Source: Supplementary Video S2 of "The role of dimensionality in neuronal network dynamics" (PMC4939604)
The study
The authors grow dissociated hippocampal cells from newborn (P2-P3) Wistar rats on flat glass, flat graphene films or three-dimensional graphene foam scaffolds, and compare the structure and spontaneous activity of the resulting networks. The cultures contain neurons and glial cells. The foam has pores of 100-500 µm and a backbone 100-200 µm thick.

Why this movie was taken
It is an example of the calcium recordings, here from a culture on graphene foam. Cells are loaded with 4 µM Fluo-4-AM, a dye that brightens when intracellular calcium rises; it is not specific to neurons. Single grey-scale widefield fluorescence view, 20x/0.75 NA objective, 256 × 256 pixels, room temperature. Stated acquisition is 5 Hz for 10 min, replayed at 25 frames per second; many frames in the file are repeats, so the real time per file frame is uncertain. No clock or scale bar is visible, and the culture age is not given for this movie. No stimulus is mentioned.

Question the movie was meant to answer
Does fluorescence change over time in cells on the foam, and if so where, how often, and with what timing between cells?

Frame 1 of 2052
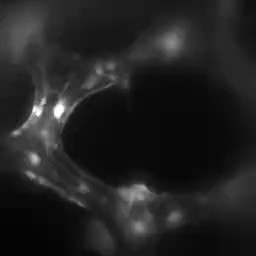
Neurons and glia have colonised the graphene backbone around an open pore, so this network follows a curved, three-dimensional surface. Compact Fluo-4-bright bodies, probably somata, sit along the strut, and thin strands run along its length and margin. These strands are probably neurites or glial processes, though the dye cannot say which. The pore is dark, with no resolved cells spanning it, so any contacts between cells in this plane probably follow the backbone. Blurred bodies elsewhere are likely cells at other depths.

In hippocampal cultures generally, action potentials open voltage-gated calcium channels. Somatic calcium then rises quickly and falls over about a second or more as pumps, exchangers and stores clear it. Recurrent glutamatergic synapses can recruit many neurons into one burst, while GABAergic cells shape its spread. Astrocytes usually signal more slowly, through IP3-driven store release. With no stimulus mentioned, the recording asks which cells become active spontaneously, and whether they do so together.

This one moment cannot be called a baseline, because nothing shows whether the cells are at rest. Two bodies at the strut's narrow part far outshine their neighbours, but a single frame cannot separate a calcium transient from heavy dye loading, cell thickness or a calcium-overloaded, unhealthy cell. Only brightening and recovery over time would show activity.

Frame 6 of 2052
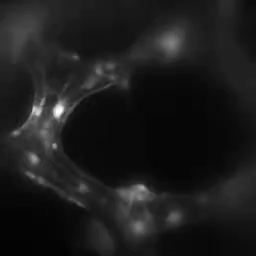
Most of the network is dimmer than a moment ago, and the drop is too broad to be calcium recovery alone. The small cell above the left bright body has lost about a third of its Fluo-4 signal and the outer-edge somata about a quarter, but blurred cells at other depths and the dark pore have lost signal too. A burst ending in spiking cells would dim the active cells and leave the pore and distant cells nearly alone. All of the drop is complete within four file frames, and the signal then holds, without the tail expected while pumps and exchangers clear calcium. The opening frame is therefore probably not continuous in time with this one, and it should not be used as the resting level.

Two small sites change in the opposite direction: a compact spot beside the pore and a body at the end of a short strand on the upper strut both become brighter and sharper. Local calcium entry cannot be excluded, but a break in the sequence and a poorly resolved opening image explain them as well. The soma below and between the two brightest bodies keeps its signal, and the right bright body stays very bright, so its high signal is still unexplained.

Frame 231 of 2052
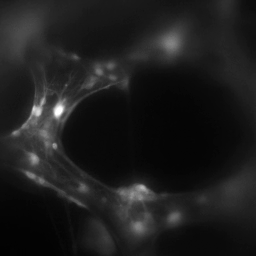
One cell on the narrow part of the strut, just below and between the two brightest bodies, is spontaneously active for most of this interval, and the first shared calcium rise arrives only at its end. The soma has at least four clear transients, each a rise of roughly half or more that recovers, the last being the largest, and it is near baseline now. Calcium entering the cytosol and being cleared best explains this. It is probably a neuron firing spikes, but an astrocyte releasing stored calcium remains possible because real timing is uncertain. During the early transients the outer-edge and lower-margin somata stay flat; one cell on the pore's far rim rises weakly with some of them.

With the soma's last transient, one outer-edge cell, a lower-margin cell and the far-rim cell start to brighten. Some 16 file frames later the whole outer edge, the small cell above the left bright body, the lower margin and the far-rim cluster are up together, by about a third, and then partly recover. This is probably a spontaneous burst that recruited the cells in two steps. A strand below the backbone brightens with it, as expected of an active neurite.

The brightest body stays bright throughout, favouring heavy loading or sustained high calcium, and the compact spot beside the pore holds nearly steady. A faint strand crosses the pore, probably a neurite or glial process, so contacts may not only follow the backbone.

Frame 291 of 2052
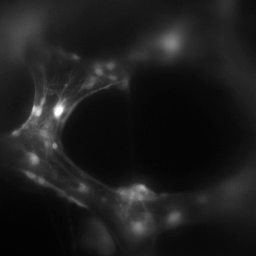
The network fires a second shared calcium rise right at the start of this stretch and is quiet for the rest of it. The outer-edge somata, the small cell above the left bright body, the lower-margin cells and the far-rim cluster rise together, by over a third, only about 20 file frames after their previous peak. Their signal halves within about eight file frames and then settles slowly to rest, as expected when spiking stops and pumps, exchangers and stores clear the calcium. A strand below the backbone rises and fades with them.

The soma below and between the two brightest bodies stays close to its baseline throughout, so the group can be recruited while this cell is silent. It was active before the previous rise, so it is not needed for each one. The two rises are of similar size despite the short gap, which suggests that synapses had recovered enough to carry a second burst, although the dye does not measure transmission.

Silence afterwards does not mean the cells are disconnected; single spikes or subthreshold input may raise somatic calcium too little to see. The brightest body remains uninformative, because its signal looks close to saturation.

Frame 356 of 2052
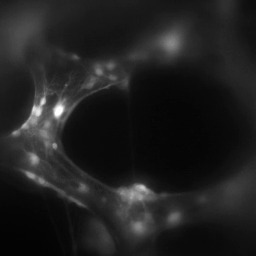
The assembly fires two shared calcium bursts in this interval, one at its beginning and one now. In the first, the outer-edge somata, the small cell above the left bright body, the lower-margin cells and the far-rim cluster jump by about a third within four file frames, stay high for some 16 frames and then recover. The plateau fits repeated spiking, with calcium entry keeping pace with clearance. The second burst starts from rest, just as abruptly and slightly larger.

The soma between the two bright bodies is out of step. It is only slightly raised when the first burst begins, peaks as the group is recovering, fires again by itself, and rises modestly with the present burst. It probably receives some of the group's excitation but has drive of its own.

The strand crossing the pore brightens with the present burst, and a strand below the backbone with both, which fits neurites carrying action potentials and admitting calcium. One cell in the upper-strut group also brightens, by over a tenth, and its neighbours less, so that group is weakly recruited. The two isolated bodies below the rim gain only the few per cent expected of haze from their surroundings, so recruitment is selective and uniformly brighter illumination is unlikely. Recurrent excitation could spread such firing, but the sampling cannot show who leads.

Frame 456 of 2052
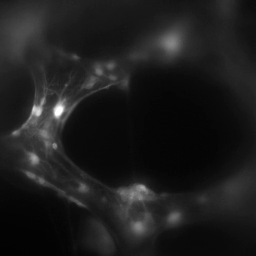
The shared calcium rise has ended, and the cells that took part are back near their resting Fluo-4 level. The small cell above the left bright body, the somata along the outer edge and the lower-margin cells all dim together. Most of the fall comes early, with half gone in about eight file frames, and the rest is slower, as expected when firing stops and pumps, exchangers and stores clear the calcium. The strand crossing the pore and one below the backbone fade too, which supports a real calcium signal in these processes. The upper-strut cell that had joined also recovers.

What stopped the burst cannot be seen. In small hippocampal cultures, bursts are thought to end through synaptic depression and a refractory period follows [PMC4446271]; inhibition could also contribute. The isolated bodies below the rim keep their own contrast, so the decline is as selective as the rise and is unlikely to be bleaching.

No shared rise follows. The soma between the bright bodies instead has a strong transient of its own around the middle, well over half above its baseline, and a weaker one later, then is low again. A far-rim cell brightens with the first of these while the outer edge stays quiet, so single cells keep firing between group bursts, through their own excitability or inputs the group does not share.

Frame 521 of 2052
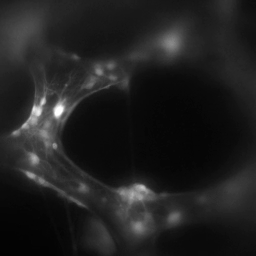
The same group of cells bursts three times in this interval, at similar strength, so the shared calcium rise recurs and its membership is stable. The small cell above the left bright body, the outer-edge somata, the lower-margin cells and the far-rim cluster rise together by about a third or more early on, again in the middle, and now. Each peak follows the last by roughly 30 file frames and calcium has largely but not fully cleared in between. The pore-crossing strand and a strand below the backbone also brighten each time, again fitting neurites that admit calcium during firing.

Repeated recruitment of the same cells suggests a connected assembly, probably linked by recurrent excitatory synapses. The later peaks are not smaller than the first, so any synaptic depression had recovered enough within this gap to let the group fire again. One upper-strut cell rises with the group, and more strongly than before; the isolated lower bodies do not visibly join and may be glia or weakly connected cells.

The soma between the bright bodies has two strong transients, each peaking while the others are already dimming. This lag suggests that group firing, or an input shared with it, excites this cell late, on top of the transients it makes alone.

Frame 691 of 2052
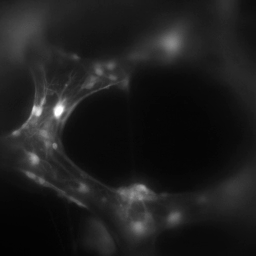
The burst ends and the assembly then rests for most of this interval, while its neighbour, the soma between the two bright bodies, stays intermittently active. The outer-edge somata, lower-margin cells and far-rim cluster halve their extra signal within about 12 file frames and then settle near rest. The pore-crossing strand and one below the backbone fade too. Clearance by pumps, exchangers and stores is again the likely cause.

The soma peaks strongly just as the group is falling, repeating its lag behind group bursts. It then stays low until past the middle, has a moderate transient, and later a long, strong one with more than one peak before returning to baseline. Late in that long transient the outer edge and far-rim cluster rise by only a few per cent. Prolonged activity in this soma is therefore not enough to make the group burst; such a small response could be sparse firing, or scattered light close to the soma.

The small cell above the left bright body and a far-rim cell also brighten once, early in the quiet stretch, without the rest. Individual members can thus be active outside group events. Intrinsic excitability, unshared inputs or, in any one cell, glial calcium release could explain this. The isolated lower bodies remain steady.

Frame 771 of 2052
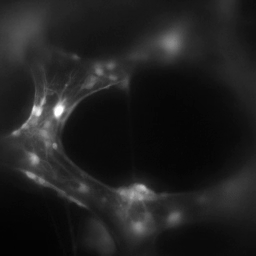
The assembly leaves its rest with three shared calcium rises in close succession: one at the start of this interval, one past the middle, and one in progress now. In each the small cell above the left bright body, the outer-edge and lower-margin somata and the far-rim cluster rise together, the first two within four file frames from rest. The third begins before the second has fully cleared and is already comparable in size. The far-rim cluster is more strongly involved now than at the first. The pore-crossing strand brightens with the second and third rises, and a strand below the backbone with all of them.

A group that can burst again so soon, without a weaker response, cannot have been strongly depressed. In hippocampal microcultures, a second evoked burst a few seconds after the first is shortened [PMC4446271]; real time is too uncertain here for a direct comparison.

The soma between the two bright bodies follows rather than leads. It peaks about eight file frames after the first rise, fires again on its own, and peaks about eight frames after the second. The likely reading is that group firing excites it late, in addition to its own drive. One upper-strut cell brightens during its solo transient and again modestly now, while the isolated lower bodies do not visibly join.

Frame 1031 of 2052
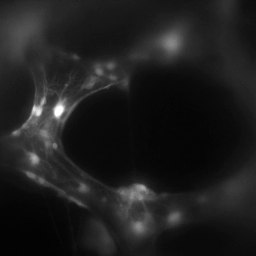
The assembly's burst ends early in this interval, a long period of mostly single-cell activity follows, and one further shared burst comes near its end. The outer-edge somata, lower-margin cells and far-rim cluster dim soon after the shared peak and stay near rest, while the pore-crossing strand and one below the backbone fade with them. This again fits firing that stops and calcium that is pumped out or taken into stores.

The soma between the bright bodies then has four clear transients. The first draws no response from most of the group. With the second, the outer edge, lower margin and one upper-strut cell brighten by about a tenth, a partial recruitment. The third again leaves the assembly near rest. Shortly after the fourth begins to fade, the outer-edge and lower-margin somata and the small cell above the left bright body rise together by over a quarter, with only a weak rise on the far rim, then recover within about 24 file frames. The soma has a smaller transient after that and is low now.

Most of its transients are not followed by a burst, so this cell is not a reliable trigger, though it may add excitation when the group is near threshold, or share an input with it. A glial cell releasing stored calcium remains possible. The isolated lower bodies stay steady.

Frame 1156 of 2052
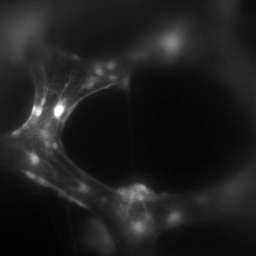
The assembly fires two shared bursts in this interval, after a quiet first part, and the second is the longer. The soma between the two bright bodies begins to rise first, strongly, together with a small increase in one outer-edge cell and the lower margin. About 12 file frames after its peak the whole group follows: outer-edge somata, lower-margin cells, the small cell above the left bright body and the far-rim cluster rise by over a third, then largely recover. The second burst starts abruptly and holds the group high for roughly 30 file frames, which fits repeated firing, before it clears; the cells are near rest now. The pore-crossing strand brightens in both, more in the longer one.

The soma is low when the second burst begins and peaks well into it, at its strongest so far. It therefore leads one burst and lags the other, which argues for some shared input or mutual excitation but against a fixed role as trigger. Slower glial calcium release in this cell remains possible.

Recruitment is also wider in the long burst: several upper-strut cells brighten, the two clearest by over a tenth. They probably receive weaker excitation that adds up when firing lasts. The isolated lower bodies show no rise of their own.

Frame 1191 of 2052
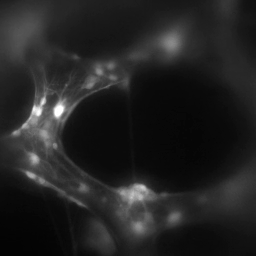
The assembly has just completed one shared burst in this short interval and is already in another. At the start the outer-edge and lower-margin somata, the small cell above the left bright body and the far-rim cluster rise together by about a third and stay high for roughly 20 file frames. They fall back almost to rest and now rise again, abruptly and together. The pore-crossing strand and one below the backbone brighten in both, and the pore strand stands out more now than in earlier bursts, again fitting neurites that admit calcium as they fire.

The soma between the two bright bodies is low when the first burst begins, peaks strongly during its later part and has mostly faded before the second. Its activity thus belongs to the end of one group burst rather than leading into the next, and a role as trigger need not be assumed. Late excitation by the group, or a slower shared input, fits better.

The upper-strut cells are recruited this time. Several brighten visibly, including two that responded little in early bursts. Closely repeated bursts may sum their synaptic input, or firing may now spread farther. The isolated lower bodies still show no rise of their own.

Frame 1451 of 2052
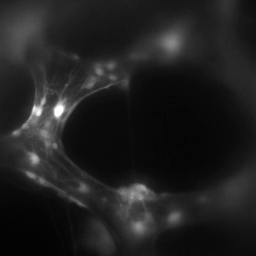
The assembly's burst ends, a long rest follows, and then the group bursts repeatedly through the later part of this interval. The outer-edge and lower-margin somata, the small cell above the left bright body and the far-rim cluster halve their extra signal in about 12 file frames and creep back to rest over several tens more. The soma between the two bright bodies has a moderate transient during this fall. The pore-crossing strand and one below the backbone fade.

Past the middle the soma fires, and about 20 file frames later the group jumps by more than a quarter within four frames or so. Three further phases follow: a weaker rise, a sustained one with several peaks, and a last brief one, the strong ones of similar size. The soma peaks again during or shortly after these events, three times in all, and both soma and group are nearly recovered now.

The assembly therefore alternates between long silence and runs of bursts. Slow recovery of synapses or a slowly changing drive could set the length of the silence, but within a run the group refires quickly, so depression cannot be deep. The upper-strut cells brighten during the sustained phase, while the isolated lower bodies keep their contrast and do not visibly join.

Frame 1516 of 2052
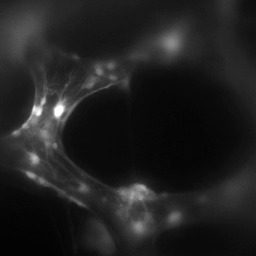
The assembly is quiet for most of this stretch and then makes a moderate shared calcium rise at the end. The soma between the two bright bodies first finishes recovering from its last transient: it is still slightly raised, then fades into its surroundings. The slow tail fits pumps, exchangers and stores removing the remaining calcium after firing stops. The outer-edge and lower-margin somata and the far-rim cluster also settle to rest.

Now the outer-edge and lower-margin somata brighten together, by about a fifth on average, and the far-rim cluster and a strand below the backbone rise more weakly. This is around half the size of a strong group burst here, so probably the cells fired fewer spikes or some did not join. The pore-crossing strand does not brighten, which also suggests that firing did not spread as far, although a small signal in so thin a process could be missed.

The soma was silent for several tens of file frames before this rise, so it does not appear to have set it off. Recurrent excitation within the assembly, or another input, is the likelier source. Incomplete synaptic recovery, inhibition or too little coincident input could each have kept the event small; the dye cannot separate these. The isolated lower bodies remain steady.

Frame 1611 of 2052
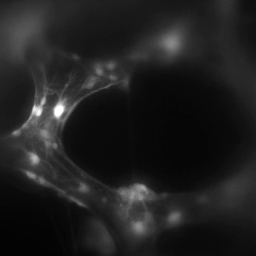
The assembly's moderate calcium rise falls back to rest, and the soma between the two bright bodies fires twice, once as the group declines and once on its own. The outer-edge somata, lower-margin cells and far-rim cluster dim within the first few tens of file frames and stay low. A strand below the backbone fades with them.

The soma brightens strongly within a few file frames of the group's peak, while the others are already dimming, and then recovers. This repeats the lag it has shown after several group events, and suggests that group firing or a shared input excites it late. Its second transient comes past the midpoint from a quiet background, is about as strong, and is back near baseline now. A far-rim cell brightens shortly after it begins to fade, but the outer edge and lower margin show no visible response.

The cell can thus be active both after the group and without it, which fits a neuron with its own excitability plus some shared input. Glial store release remains possible. The isolated lower bodies stay steady, and the upper-strut cells hardly change, so neither the weak group event nor the soma's solo transient recruits them.

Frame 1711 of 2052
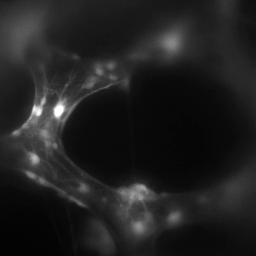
The assembly bursts first, the soma between the two bright bodies fires after it, and the group then enters a second, repeated burst. At the start the outer-edge and lower-margin somata, the small cell above the left bright body and the far-rim cluster rise together from rest by about a third, and recover. The soma is near baseline during that burst and brightens sharply only afterwards, while the group is low. It has largely faded before the group rises again near the middle. This second episode has at least three peaks, the later ones nearly as strong as the first, and calcium clears only partly between them. The soma fires again with these later peaks. All are near rest now.

The group's opening burst without the soma, and the soma's solo transient between bursts, show two partly independent sources of activity. The gap between that transient and the next group rise is long for direct synaptic triggering, so coincidence or a slow shared input is as likely.

The pore-crossing strand brightens with each group burst, again fitting a neurite that admits calcium during firing. Some upper-strut cells rise modestly in the repeated episode; the isolated lower bodies show no rise of their own.

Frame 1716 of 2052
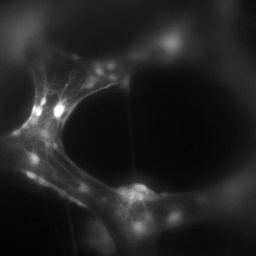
The assembly has gone from near rest to a strong shared burst within five file frames. The small cell above the left bright body, the outer-edge and lower-margin somata and the far-rim cluster all brighten together. An onset this abrupt, compared with the more gradual recoveries earlier, fits synchronous spiking that opens voltage-gated calcium channels faster than pumps and exchangers can clear the calcium. It argues against slow glial waves as the main cause, although real timing remains uncertain.

The pore-crossing strand brightens along its visible length, as does a strand below the backbone. That is expected of neurites invaded by action potentials, and the pore strand could carry signals directly between opposite rims, though its synapses cannot be seen.

The soma between the two bright bodies does not clearly join: it gains only a few per cent, no more than haze from its bright neighbours could add. It was active earlier, but no fresh transient in it is visible at this onset, so recurrent excitation within the group, or another input, probably sets off the burst. The upper-strut cells brighten only slightly and the isolated lower bodies show no rise beyond that of their surroundings, so recruitment remains selective.

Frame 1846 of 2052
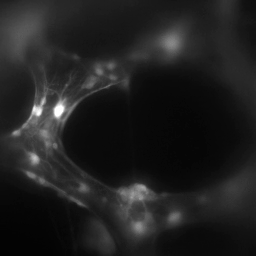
The assembly's strong burst is over, and most of its cells have cleared the extra calcium. The decline is interrupted early by a smaller second peak in the outer-edge and lower-margin somata and the far-rim cluster, probably a brief resumption of firing. After it they settle near rest. The rise took no more than five file frames, while half of the signal is lost only after about 20, so this fits spikes that admit calcium quickly and pumps, exchangers and stores that remove it more gradually. The pore-crossing strand and one below the backbone fade too, again fitting neurites that have stopped firing.

The small cell above the left bright body does not follow the rest. It falls, then rises again alone and stays raised and fluctuating for much of the interval before recovering. Sustained intrinsic firing, an unshared input or release from calcium stores could each do this; other members stay low, so membership of the assembly does not tie a cell's activity to group bursts.

The soma between the two bright bodies shows no clear transient, unlike after several earlier bursts, so the end of a group burst does not reliably trigger its firing. The group's silence may reflect synaptic depression, after-hyperpolarisation or too little excitatory input. The isolated lower bodies stay steady.

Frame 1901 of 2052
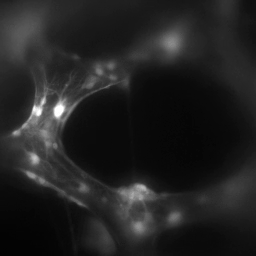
The assembly fires a clear shared burst early in this interval, rests, and is starting another now. In the first, the outer-edge and lower-margin somata, the small cell above the left bright body and the far-rim cluster rise together by over a quarter within about four file frames. Their signal halves within roughly eight and is near rest before the middle of the interval. This is shorter than the preceding burst, and probably reflects a single volley or a few spikes rather than repeated firing. The pore-crossing strand and one below the backbone brighten with it and fade again.

During the rest that follows, the cell at the tip of the narrow part brightens slowly on its own. A gradual rise without the others looks more like store release or a slow change in that cell's firing than a group volley. Now the outer-edge and lower-margin somata and the far-rim cluster begin to rise together again, and so do both strands.

The soma between the two bright bodies shows no clear transient, only a faint lift with the burst that light from its neighbours could explain. The assembly is thus recruited without it, probably by recurrent excitation or another input. The isolated lower bodies stay steady.

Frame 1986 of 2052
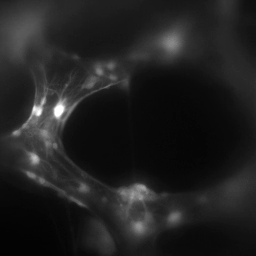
The assembly's calcium rise grows into a full shared burst at the very start of this interval and then clears. The outer-edge and lower-margin somata, the small cell above the left bright body and the far-rim cluster climb to over a quarter above rest within the first few file frames, lose half of that in about eight more, and are near rest soon afterwards. The pore-crossing strand and one below the backbone peak and fade with them, while fine processes on the strut stay about as sharp, so falling calcium in neurites explains the change better than a focus shift.

So short a burst fits few spikes per cell. Inhibition, synaptic depression or limited excitatory drive could each have kept it from being prolonged, and the dye cannot tell these apart.

Later the group stays quiet while single cells do not. The cell at the tip of the narrow part fluctuates repeatedly, and near the end one upper-strut cell brightens, with only a few per cent of change elsewhere. Local excitability, unshared inputs or glial store release could drive these. The soma between the two bright bodies shows no clear transient, extending its silence since before the last strong burst, so its drive varies over time. The isolated lower bodies stay steady.

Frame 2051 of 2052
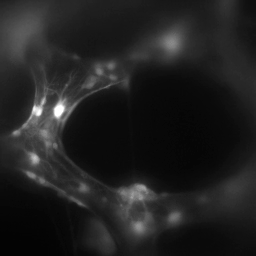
The assembly makes one more shared burst, brief but of clear size, and then rests to the end of the recording. The outer-edge somata, the small cell above the left bright body, the lower-margin cells and the far-rim cluster rise together by over a quarter within a few file frames, lose half of that in about eight and are near rest within about 20. The pore-crossing strand and one below the backbone brighten and fade with them. This fits a short, near-synchronous volley whose calcium is cleared quickly. It matches the previous two bursts in height and duration, so the assembly has settled into single short events rather than the longer or clustered ones it made before. Why is not visible; a lower background drive or stronger inhibition are possible.

The soma between the two bright bodies stays silent, so its earlier independent activity has not resumed. The upper-strut cells, weakly recruited in several earlier bursts, rise little now, and the isolated lower bodies never showed a rise of their own. Over the recording, the foam network therefore shows a recurring, selective assembly beside a partly independent cell that fell silent while the group continued. Real event rates and firing order remain unresolved because real timing is uncertain.

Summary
Neurons and glia occupy a graphene strut around an open pore. Most spontaneous calcium activity there comes from one assembly: the small cell above the left bright body, the outer-edge and lower-margin somata and part of the far-rim cluster. The assembly is silent until about file frame 200 and then makes about 26 shared rises of roughly 20-40%. They come in runs (217-237, 293-357, 465-521, 697-773, 1093-1193, 1345-1437, 1613-1717) and as single events (1001, 1517, 1853, 1905, 1997). Most rise within four to eight file frames and lose half their height in 8-20. This fits synchronous spiking that admits calcium, followed by clearance by pumps, exchangers and stores. Recurrent glutamatergic excitation probably recruits the group, and synaptic depression or inhibition probably ends each burst, but neither was measured.

A soma between the two bright bodies has about 30 transients of its own up to about 1697, then none clearly. One upper-strut cell, and more weakly others, joins many bursts, most visibly near 521 and 1193; the isolated lower bodies show no rise of their own. The network is near rest at 2051.

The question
The movie answers this partly. Fluo-4 signal clearly changes and recovers, selectively: the assembly is raised at 357, 773, 1193, 1717 and 1905 and near rest at 456, 1031, 1846 and 2051. The count of about 26 depends on the threshold, and intervals are irregular, from about 16 to about 230 file frames between successive peaks. Within the assembly, cells rise together as far as sampling every fourth file frame resolves, except for occasional solo activity and a staggered start near 200. The separate soma tends to peak four to eight file frames after the group, more than chance shifts of the traces would give, but it also fires alone and sometimes first.

Limits: real rates and lags stay unresolved because file timing is uncertain. Frame 1 looks like the late recording, not frame 5, so it is probably out of sequence and not a baseline. Resting signal of most cells climbs by 10-26% while the compact spot beside the pore loses about a quarter, so slow drifts are not calcium events. Cell identity is unknown, and the brightest body is near saturation.

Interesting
1. The soma between the bright bodies is only partly coupled. It usually follows group rises (469, 501, 529, 705, 761, 1177, 1521), precedes a few (201, 1081, 1325), fires alone (41, 413, 1581), and falls silent while bursts continue. It could be an intrinsically active neuron, an interneuron or a glial cell. I am confident of the partial independence and fairly confident of the lag, not of its identity. Patch recording, post-hoc GABA/GFAP staining and glutamate-receptor blockers would help.

2. A thin strand crossing the pore brightens with most strong group bursts, clearest at 1193 and 1717, and not at the moderate event at 1517. It may be a neurite linking opposite rims without following the backbone. I am moderately sure it carries calcium signals, unsure that it connects active partners. Laser-cutting it, tetrodotoxin and axon/dendrite staining would test this.

3. Bursts can follow each other within about 20 file frames without getting smaller (753 then 773), yet silences reach over 200. In hippocampal microcultures a second evoked burst after 5 s is shortened [PMC4446271], so slow depression alone may not set this pattern; a slowly varying drive is a guess. Confidence is moderate for the pattern, low for the cause. Recording with a real clock, with evoked paired bursts and GABA-A block, would test it.

